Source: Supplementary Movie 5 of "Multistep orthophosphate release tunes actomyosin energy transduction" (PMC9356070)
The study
The authors ask how release of phosphate from myosin's active site relates to the powerstroke, the force-generating swing of the lever arm. They combine modelling, single-molecule fluorescence and high-speed atomic force microscopy (AFM).

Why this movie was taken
It shows purified rabbit skeletal muscle proteins, not cells. Heavy meromyosin (HMM, a two-headed myosin fragment) is bound to actin filaments on a mica-supported lipid bilayer, with ADP and metavanadate, used as an analog of the ADP-phosphate state. In the main approach, each of the two heads binds a different, roughly parallel filament. There is no fluorescence; AFM maps surface height. Panel a appears to be the original image; b and c appear to be processed 3D surface plots that join points of equal height, and c carries the clock. The models below label myosin-ADP-VO4 and F-actin and show how the lever arm angle to the filament is measured; + marks the barbed end. The printed clock runs from 0.15 to 15.30 s; the stated rate for such recordings is 150 ms per frame. The scale bar's length is not given with this file.

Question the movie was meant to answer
With ADP and vanadate, how are the lever arms oriented relative to actin, and does their orientation stay the same or change over time?

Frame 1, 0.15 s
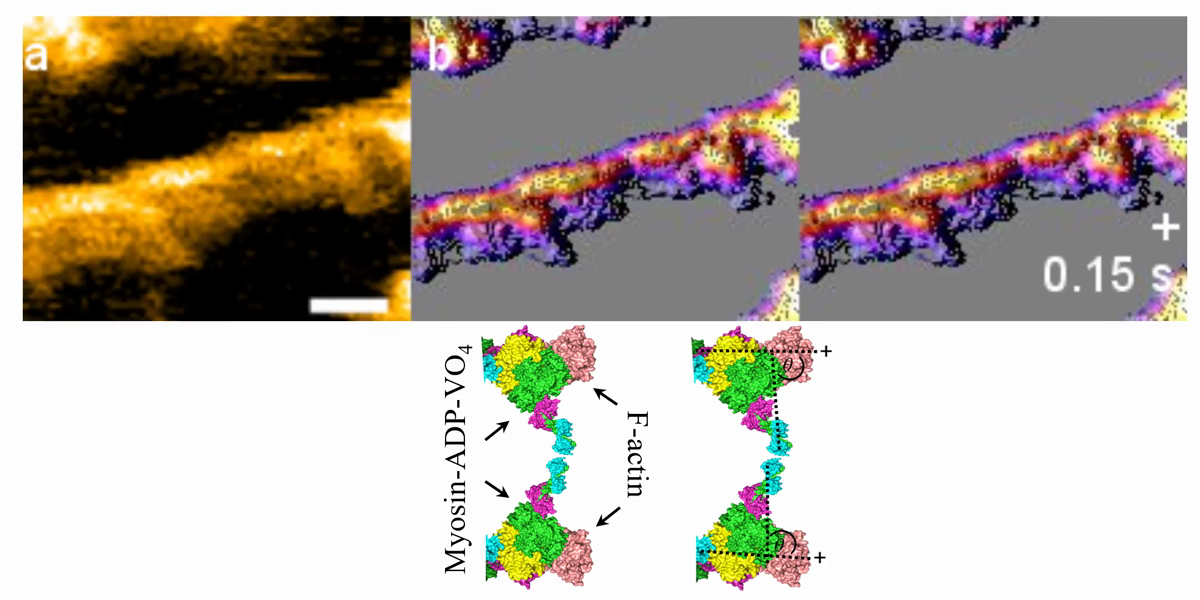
This is muscle's force generator reduced to its essentials: actin filaments and HMM, whose two heads each carry an actin-binding motor domain and a lever arm stiffened by light chains. In muscle, ATP detaches the head, hydrolysis primes the lever, and the head rebinds actin with ADP and phosphate still in its active site. The lever's tip then swings toward the barbed end, driving the filament pointed end first, while phosphate leaves. Which comes first, swing or release, is the dispute. Vanadate sits in phosphate's place and leaves slowly, so it should hold heads in an ADP-phosphate-like state long enough to watch. A primed lever should stand roughly across the filament or lean toward the pointed end; a swung one should slant toward the barbed end, marked +.

Here one actin filament forms a continuous tall ridge, with parts of neighbours on both sides. Lower, uneven protein projects from one flank in clumps, probably HMM heads and levers, so myosin appears to be already bound despite the nucleotide analog. The clumps overlap and no complete bridge to a neighbouring filament is resolved, so I can't yet assign individual lever angles. One frame also can't show whether they hold or swing.

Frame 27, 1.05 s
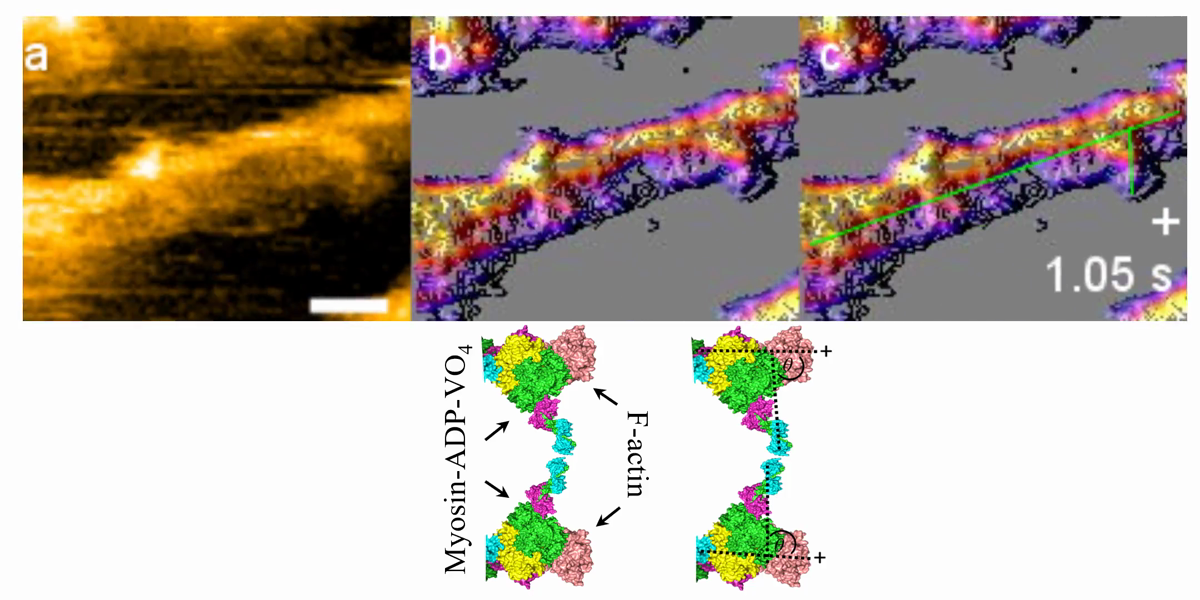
The bound heads look more primed than swung: the levers that can now be measured stand roughly across the actin filament or lean slightly toward its pointed end, as expected if vanadate is holding the active site in an ADP-phosphate-like state. The head nearer the barbed end keeps its place from 0.15 to 1.05 s. Its drawn lever runs about 104° from the barbed-end direction at 0.30 s, 97° at 0.45 s, 83° at 0.60 s and 107° at 1.05 s. A second lever, farther toward the pointed end, reads about 111° at 0.30 s, 91° at 0.60 s and 97° at 0.75 s; its projection then merges into a broad shelf, so I can't say whether that head detached or is just unresolved.

This variation is back and forth, probably thermal flexing plus error in drawing the axis on a bending filament. Other work finds the swing takes no more than a few milliseconds [PMC12689349], so at 150 ms per frame a powerstroke should appear as a jump toward the barbed end. No clear one appears yet. A tall knob stands on the opposite flank at 0.90 s, and at 1.05 s one stands slightly more than a scale-bar length nearer the pointed end. One protein leaving and another binding is likelier than one head sliding that far, though either knob could be loosely attached protein.

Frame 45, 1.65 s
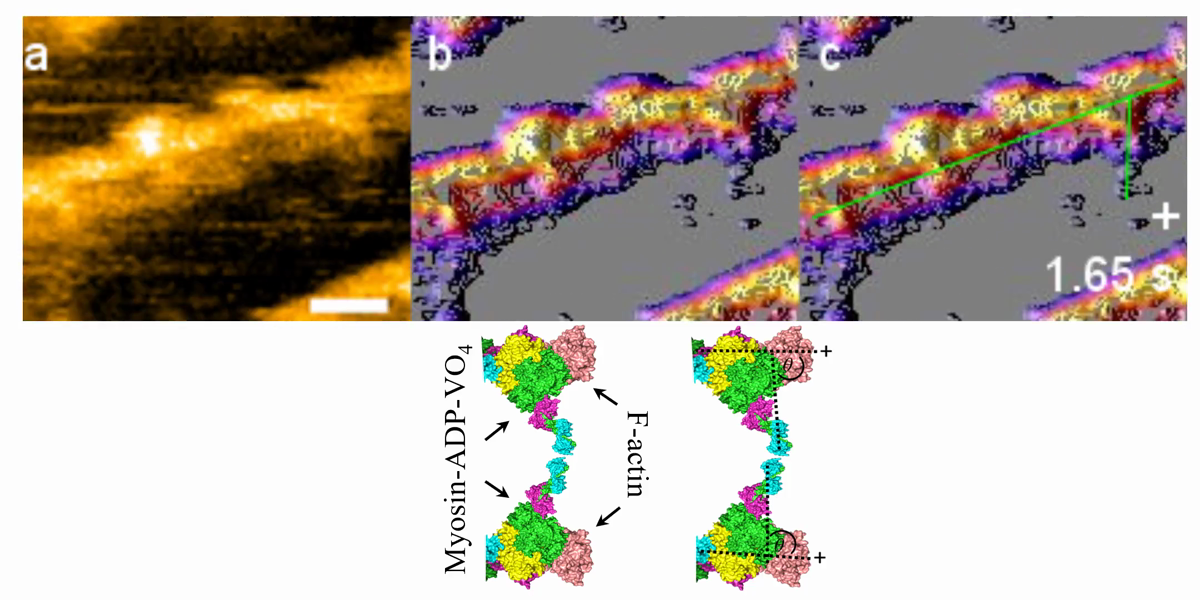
The lever nearer the barbed end slants toward that end for one frame, then returns. Its drawn angle from the barbed-end direction goes from about 107° at 1.05 s to 66° at 1.20 s, 91° at 1.35 s and 113° at 1.65 s. The 66° value resembles a swung lever, but mainly because the lever's drawn base sits farther toward the pointed end while its tip moves less. It could be a brief real excursion, a shift of the head on actin, or the axis being placed differently on a blurred head. Going back fits a primed but flexible lever, but it doesn't exclude a stroke: optical-trap work on cardiac myosin reports strokes that reverse when phosphate rebinds [PMC6748826], and an occupied phosphate site might favour reversal here too.

At 1.50 and 1.65 s a faint, broken projection reaches farther toward the neighbouring filament. That may be the partner head or the junction of a two-filament bridge, but no continuous bridge is resolved. The opposite knob holds its place from 1.05 s onward, so it's probably bound firmly rather than loosely.

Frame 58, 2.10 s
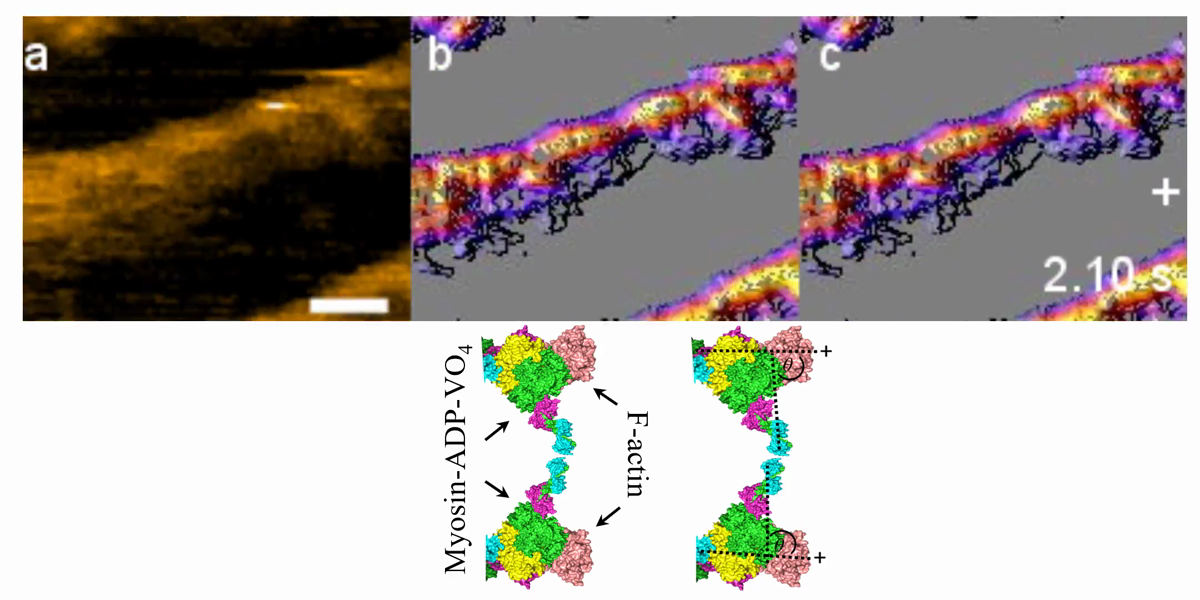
The protein on the opposite flank leaves the actin filament between 1.65 and 1.80 s: the tall knob vanishes within one frame and hasn't returned by 2.10 s, leaving a straighter, smoother edge. I called it firmly bound, but its abrupt loss argues against that. If it was an HMM head, detachment would fit the weak actin affinity known for myosin holding ADP and a phosphate analog; the scanning tip could also have knocked it off.

Myosin on the other flank stays. Near the barbed end, a short ridge leaves the filament at 1.80 s and is still there at 2.10 s, slanting somewhat toward the barbed end. It could be a tilted lever, but could equally be part of the motor domain. No axis is drawn at 1.80, 1.95 or 2.10 s, and the tip of the projection is broken up, so I wouldn't call this a powerstroke. The whole scan is fainter at 2.10 s, neighbouring filament included, so that fading doesn't mean heads were lost.

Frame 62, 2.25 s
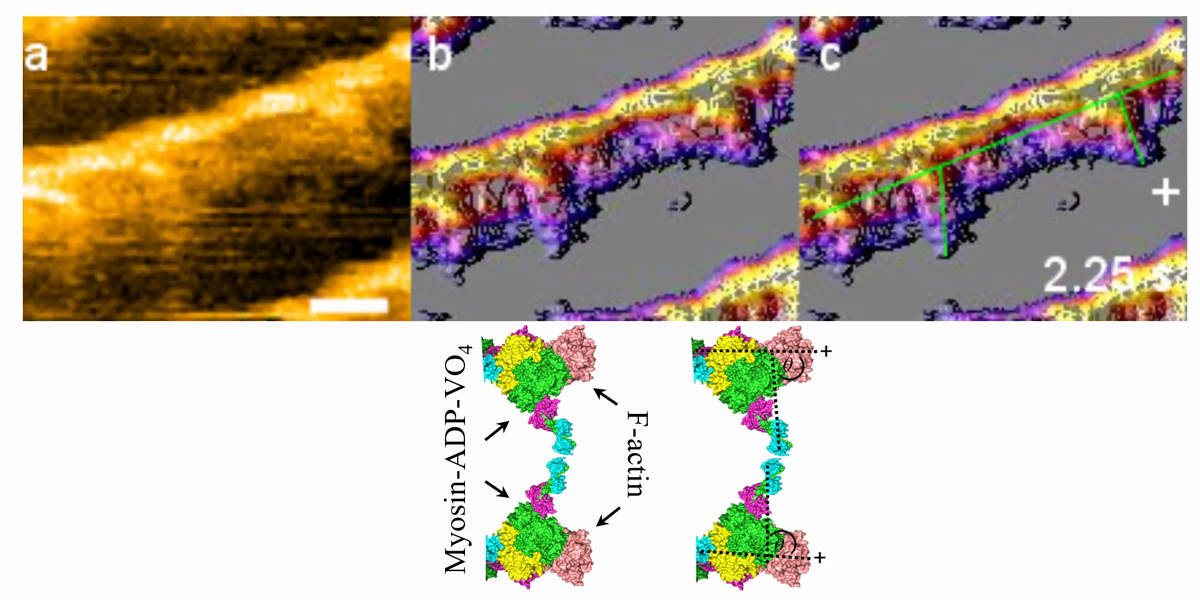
Two bound levers can be measured again, and both look primed, as expected if vanadate is holding ADP-phosphate-like heads on actin. The lever nearer the barbed end stands about 92° from the barbed-end direction. A second, farther toward the pointed end, is at about 109°, so it leans slightly toward that end. The barbed-end slant of the short ridge seen from 1.80 to 2.10 s hasn't lasted. It may have been part of the motor domain, a flexible lever caught mid-bend, or a tilt that reversed; with no axis drawn in those frames, I can't choose.

The second lever stands at nearly the same site as the one marked from 0.30 to 0.75 s. That head was probably bound but unresolved in between, though rebinding or a different head would look the same. The actin ridge is tall and continuous again, so the earlier fading reflected the scan. The knob's site on the opposite flank stays empty. Neither lever tip visibly joins a partner from the neighbouring filament.

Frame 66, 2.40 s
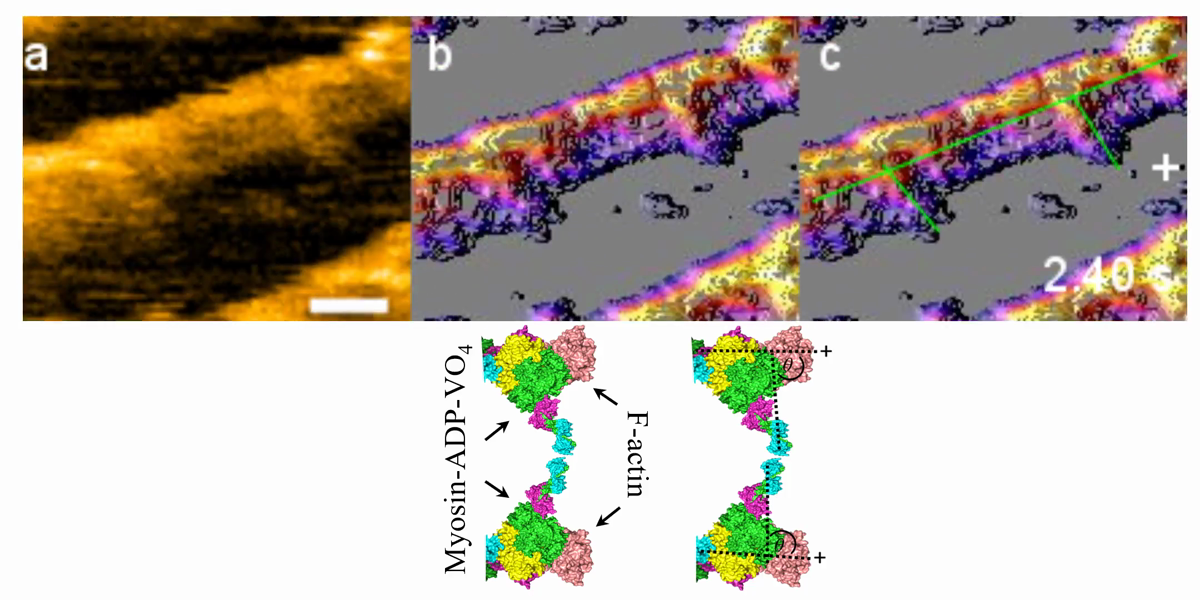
Both bound levers now slant toward the barbed end, the first time two do so together, but one frame doesn't establish a powerstroke. The lever nearer the barbed end goes from about 92° to 80°, and the farther one from 109° to 72°. In both, the drawn base moves toward the pointed end while the tip moves less. Actin pulled pointed end first by two strokes could look like this.

Two strokes needn't mean that two heads lost vanadate in the same 150 ms: whether the lever can swing before phosphate leaves is the point in dispute, and optical-trap work on cardiac myosin supports swing first [PMC6748826]. But the neighbouring filament is displaced too, and the main actin ridge is lower and patchier, so sample drift or scan distortion probably contributes. The unequal rotations suggest that isn't all: lever flexing or uncertain axes on blurred heads could supply the rest. The farther lever's short, broad projection makes its 72° especially uncertain. Persistence would favour a stroke; reversal would leave flexing and a reversible stroke both possible.

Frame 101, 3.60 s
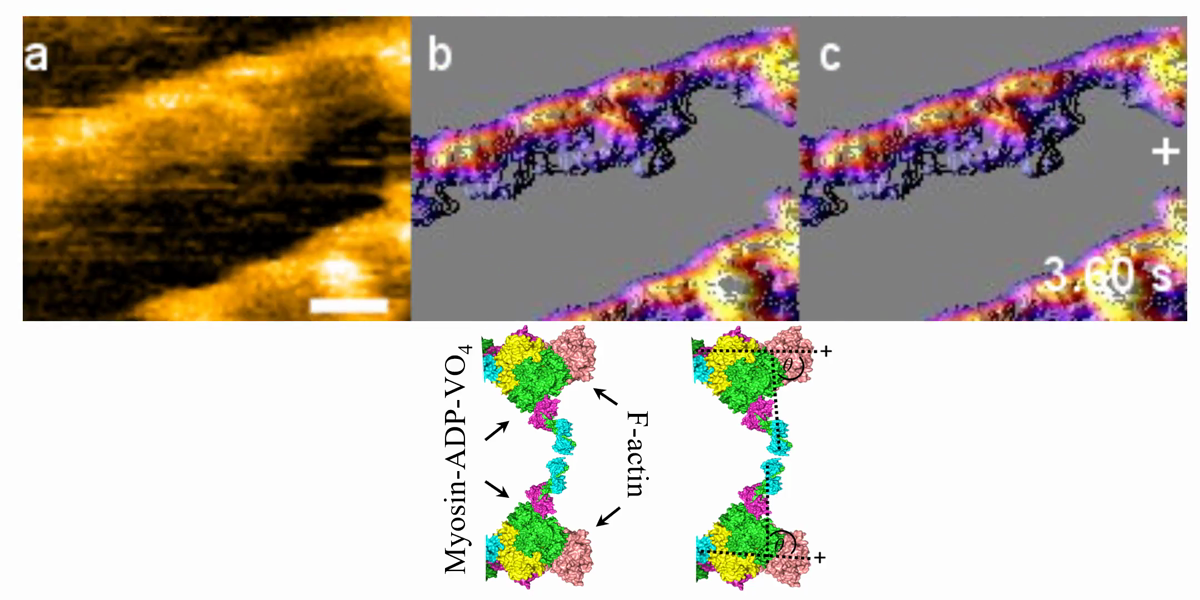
The lever of the myosin head nearer the barbed end stands up again, so its slant at 2.40 s was temporary. Its angle goes from 80° to about 100° at 2.55 and 2.85 s, 90° at 3.00 s and 94° at 3.15 s, while the head stays on actin. This is the clearest stretch so far, with the lever standing out as a distinct arm, and it looks primed throughout. A flexible lever would do this; so would a stroke that reversed, which these angles alone can't exclude. The farther lever is no longer marked; low protein remains along that flank in the original map, so I can't tell whether its slant persisted or the head detached.

On the opposite flank, tall protein appears by 2.70 s, remains through 3.30 s and is gone by 3.60 s. Its coming and going fits weak, reversible binding by another head, though tip disturbance could also remove it.

At 3.60 s a short ridge slants toward the barbed end again, with no axis drawn. The projection has also shifted toward the pointed end, through drift or filament movement, so this isn't yet evidence of a stroke.

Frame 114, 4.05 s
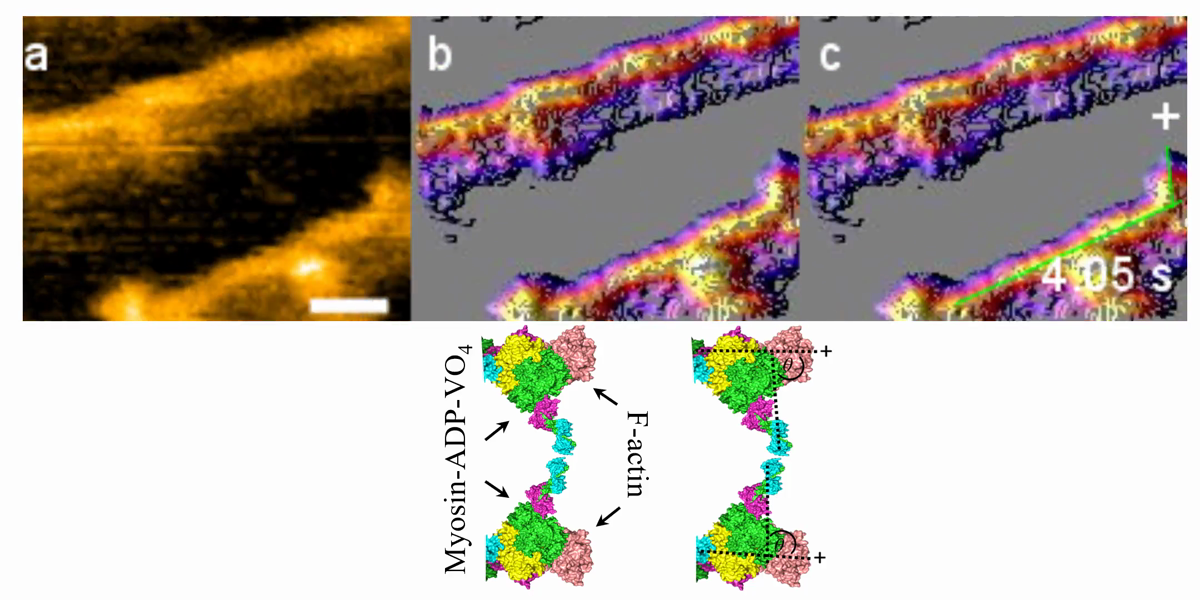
A myosin head on the main filament slants more strongly toward the barbed end than in any earlier measurement, about 60° at 3.75 s by my estimate, extending the unmeasured slant at 3.60 s. Two consecutive frames make a swung lever more plausible, but the attachment lies farther toward the pointed end at 3.75 s, so this may be the second head rather than the first head rotated. By 3.90 s its knob-ended arm has gone, and only a broad shelf remains at 4.05 s. The lever may have folded back or blurred; the tall protein still against actin gives no clear sign of detachment.

On the neighbouring filament, a lever now rises from its facing side at about 70°, the first measured there. AFM can't see vanadate, so the slants could mean swung levers, vanadate loss or flexible levers still primed. No bridge joins the filaments. A tall knob also appears farther toward that filament's pointed end at 4.05 s, through binding or drift into view.

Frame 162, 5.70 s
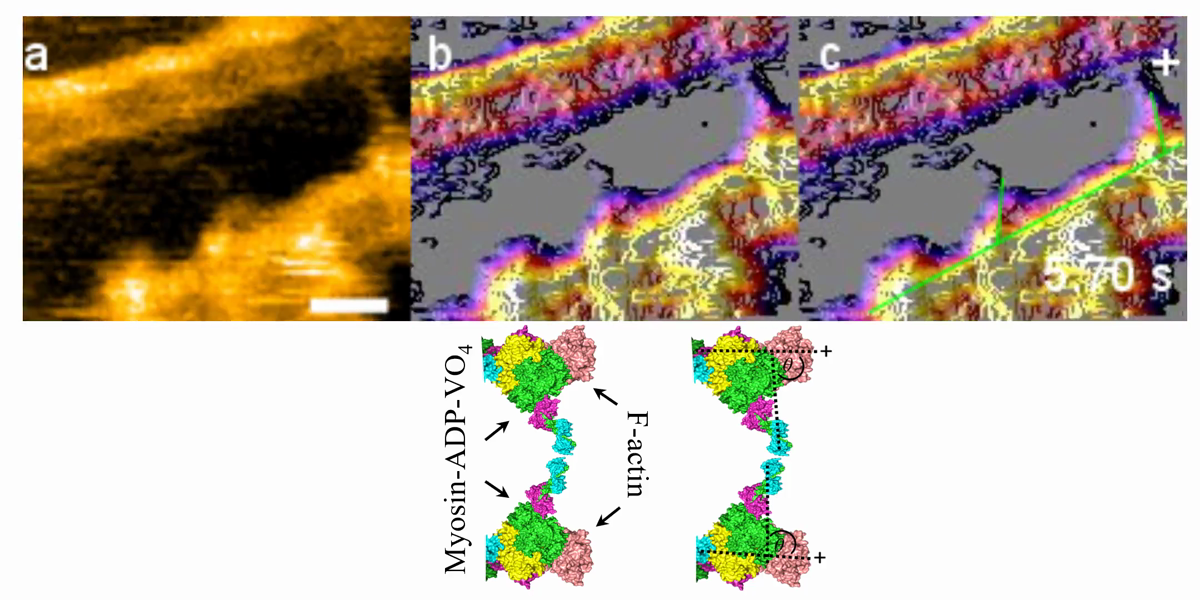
HMM now does what the models show: it spans two actin filaments, one head on each. From 4.20 to 4.50 s a thin, continuous bridge joins the neighbouring filament's knob to the main filament's shelf, so that knob was probably an HMM head. At 4.50 s the lever on the main filament reads about 88° and its partner 74°. Joined levers strain each other, so those angles aren't independent.

The bridge thins at 4.65 s and is gone by 4.80 s, though the knob stays. The main-filament head may have let go, or the junction become too mobile to image. The partner's lever then reads about 48°, leaning farther toward the barbed end without a visible tether, though on a short arm.

On the neighbouring filament, a new projection appears between the two marked sites by 5.10 s, at 67°, then 57° at 5.70 s; at 5.55 s a thin strand links it to the main filament. The lever nearer the barbed end stays at about 70-84°, and by 5.70 s its arm reaches nearly to the main filament. This lasting barbed-end slant makes swung levers more plausible, but no swing was caught, and vanadate may still be bound.

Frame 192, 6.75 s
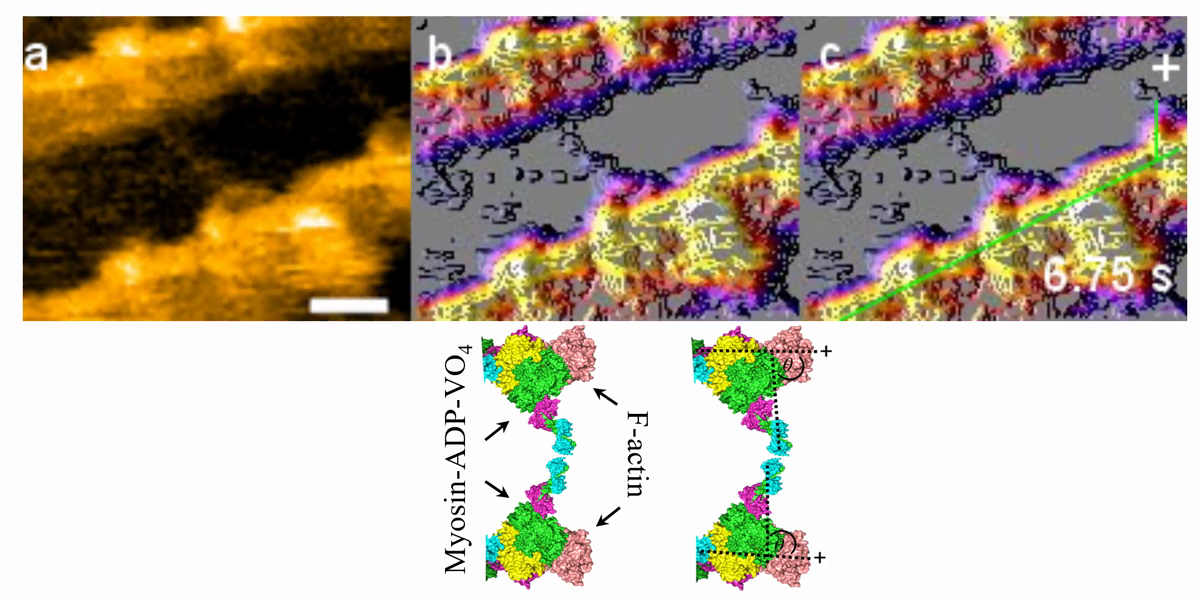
Three myosin heads hold their sites on the neighbouring filament while their levers read back and forth, so the slant I called lasting at 5.70 s now looks less fixed. The lever nearest the barbed end goes from 75° to 87° at 5.85 s, 64° at 6.15 s, 78° at 6.30 s, 70° at 6.45 s and 63° at 6.75 s. The middle one is about 57° at 6.15 s, 83° at 6.45 s and 72° at 6.60 s. The third, farthest toward the pointed end, moves from 58° at 6.15 s to 94° at 6.45 s, opposite to a powerstroke.

Flexing about a mild barbed-end lean could explain this, as could reversible swings; axis error on short, blurred arms contributes to both. Vanadate occupancy remains invisible. The middle arm stands out with a knob at 6.15 s, then becomes a low shelf again, while its base stays bound. At 6.60 s a thin strand runs from the middle head to the main filament, slanting toward the pointed end, probably HMM's partner head or tail; it is fainter at 6.75 s.

The long arm near the barbed end has shortened by 6.15 s without rebuilding a bridge. Tall spots on the main filament at 6.75 s may be newly bound heads.

